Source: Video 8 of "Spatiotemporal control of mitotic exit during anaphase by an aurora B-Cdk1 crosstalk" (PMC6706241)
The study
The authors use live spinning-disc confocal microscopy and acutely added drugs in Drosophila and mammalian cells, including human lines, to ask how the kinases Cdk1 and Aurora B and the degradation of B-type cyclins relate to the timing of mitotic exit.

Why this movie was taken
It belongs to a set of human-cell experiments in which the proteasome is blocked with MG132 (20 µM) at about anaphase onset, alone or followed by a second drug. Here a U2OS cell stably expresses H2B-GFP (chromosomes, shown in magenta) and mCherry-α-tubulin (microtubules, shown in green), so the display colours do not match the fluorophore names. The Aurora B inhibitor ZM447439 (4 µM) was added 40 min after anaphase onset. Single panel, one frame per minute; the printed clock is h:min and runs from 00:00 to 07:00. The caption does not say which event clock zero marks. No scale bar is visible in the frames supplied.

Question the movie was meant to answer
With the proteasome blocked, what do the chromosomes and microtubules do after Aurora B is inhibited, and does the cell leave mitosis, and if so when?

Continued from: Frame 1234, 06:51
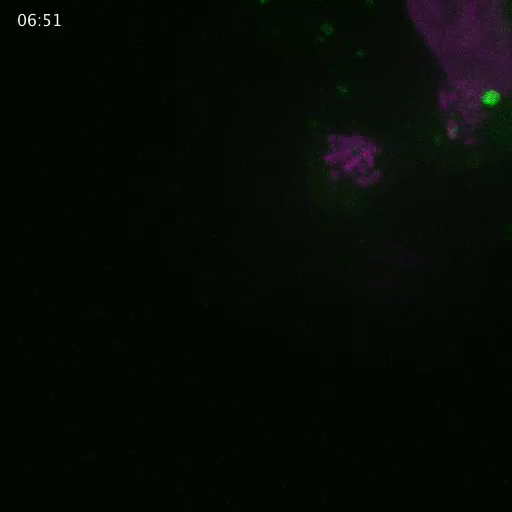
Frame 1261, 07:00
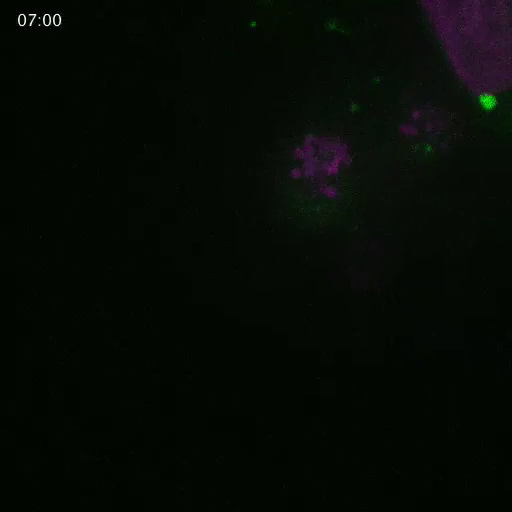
The cell ends the movie still in mitosis, almost 7 h after anaphase onset and about 377 min after ZM447439's expected arrival. In the larger set, chromosomes open from a packed cluster into a ring by 06:55 to 06:59, with a few condensed bodies detached at its edge by 07:00. Tubulin there is only a faint haze on one side, so weak microtubules may still move chromosomes, though the ring could also be a tilted view.

The other set emerges from beside the neighbour's nucleus as separate clumps next to small, sister-facing tubulin foci, then dims, probably leaving focus.

Neither set decondenses or forms a smooth nucleus, and no midzone reappears. The study's MG132-only U2OS cell looks much the same at 07:00, with loose condensed chromosomes and faint tubulin, so adding ZM447439 makes no obvious difference. Exit would be visible if it happened: in its MG132-arrested cell given a Cdk1 inhibitor 90 min after anaphase onset, chromosomes fuse into smooth, lobed masses within about half an hour. Aurora B inhibition, assumed effective, thus does not release this cell while the proteasome is blocked, consistent with exit requiring loss of Cdk1 activity through B-type cyclin degradation. One cell without a Cdk1 readout cannot prove that cause.

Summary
Proteasomal destruction of securin lets separase part sister chromatids, while loss of B-type cyclins lowers Cdk1 activity so that phosphatases can drive mitotic exit. This U2OS cell separates the two processes. Its single H2B plate at 00:00 splits at about 00:02–00:04, so separase has evidently acted. The chromatid sets move apart until about 00:15, but tubulin builds no compact midzone, although its outline narrows at the equator as if a furrow were closing. By 00:32 the sets have drawn somewhat closer, and each still holds condensed chromosomes around its own microtubule array.

ZM447439 was due near 00:43. Afterwards chromosomes stay condensed while the arrays turn, with shapes that alternate between rosettes and lopsided cones, probably mostly monopolar. One set largely leaves focus by 03:19 and returns, still condensed, by 03:28. Tubulin falls to about a third of its starting brightness by 03:00 and lower after 04:45, yet an isolated H2B rod joins one set near 04:47, and chromosomes loosen near 05:58 and regroup by 06:51. At 07:00 H2B is still clumped. Persistent cyclin B-Cdk1 activity is the likeliest explanation, but was not measured here.

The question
The movie answers this fairly directly for one cell. After Aurora B inhibition, chromosomes remain condensed and keep rearranging on microtubules that persist for hours while fading. The cell does not visibly leave mitosis by 07:00, about 377 min after the expected addition. The arrest is already present at 00:40; clumped chromosomes at 01:37, 03:19 and 07:00, against a smooth neighbouring interphase nucleus, show it continues. The study's MG132-only U2OS cell shows the same condensed rosettes, a similar tubulin fade and no exit over 9 h, so nothing here can be credited to Aurora B inhibition. By contrast, its MG132-arrested cell given a Cdk1 inhibitor turns its chromosomes into smooth, lobed masses within about half an hour. Aurora B inhibition therefore does not force exit while the proteasome is blocked, whereas Cdk1 inhibition does, consistent with a need for B-type cyclin degradation. Cyclin levels, Cdk1 activity and ZM447439 efficacy are unseen, and focus changes obscure some chromosomes.

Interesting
1. Separated chromatid sets rebuild microtubule arrays, apparently mostly monopolar, although paired tubulin patches appear at 03:37 and flank one set at about 04:15–04:43. Mitotic kinase activity may restore metaphase-like microtubule dynamics around a single centrosome, with later centriole separation adding a pole. Rosettes also form in the MG132-only cell, so Aurora B inhibition is not their cause. I am moderately sure of the arrays, but unsure of pole number. Three-dimensional imaging with centrin and γ-tubulin markers would test this.

2. The midzone fails to become compact by 00:12, before ZM447439. The MG132-only cell builds a thick midzone by about 00:11, while the MG132 cell later given a Cdk1 inhibitor lacks one at 00:12. The amount of cyclin B left when MG132 acts may set whether PRC1 and Aurora B can reach the midzone; that is a guess. A missing midzone is not needed for the sets to approach, since they also do so in the cell that has one. Imaging cyclin B1 with PRC1 in MG132-treated cells would test this.

3. Two small H2B bodies lie outside the sets: one already off the metaphase plate at 00:00, the other left in the gap at anaphase. Only one is clearly followed after about 01:23, as a condensed rod that reaches a tubulin spot of the smaller set and joins it near 04:47. It may be a left-out chromosome captured by microtubules hours after anaphase, and its condensation away from both arrays suggests a cell-wide mitotic state. I am unsure which body it is. A kinetochore marker would help.

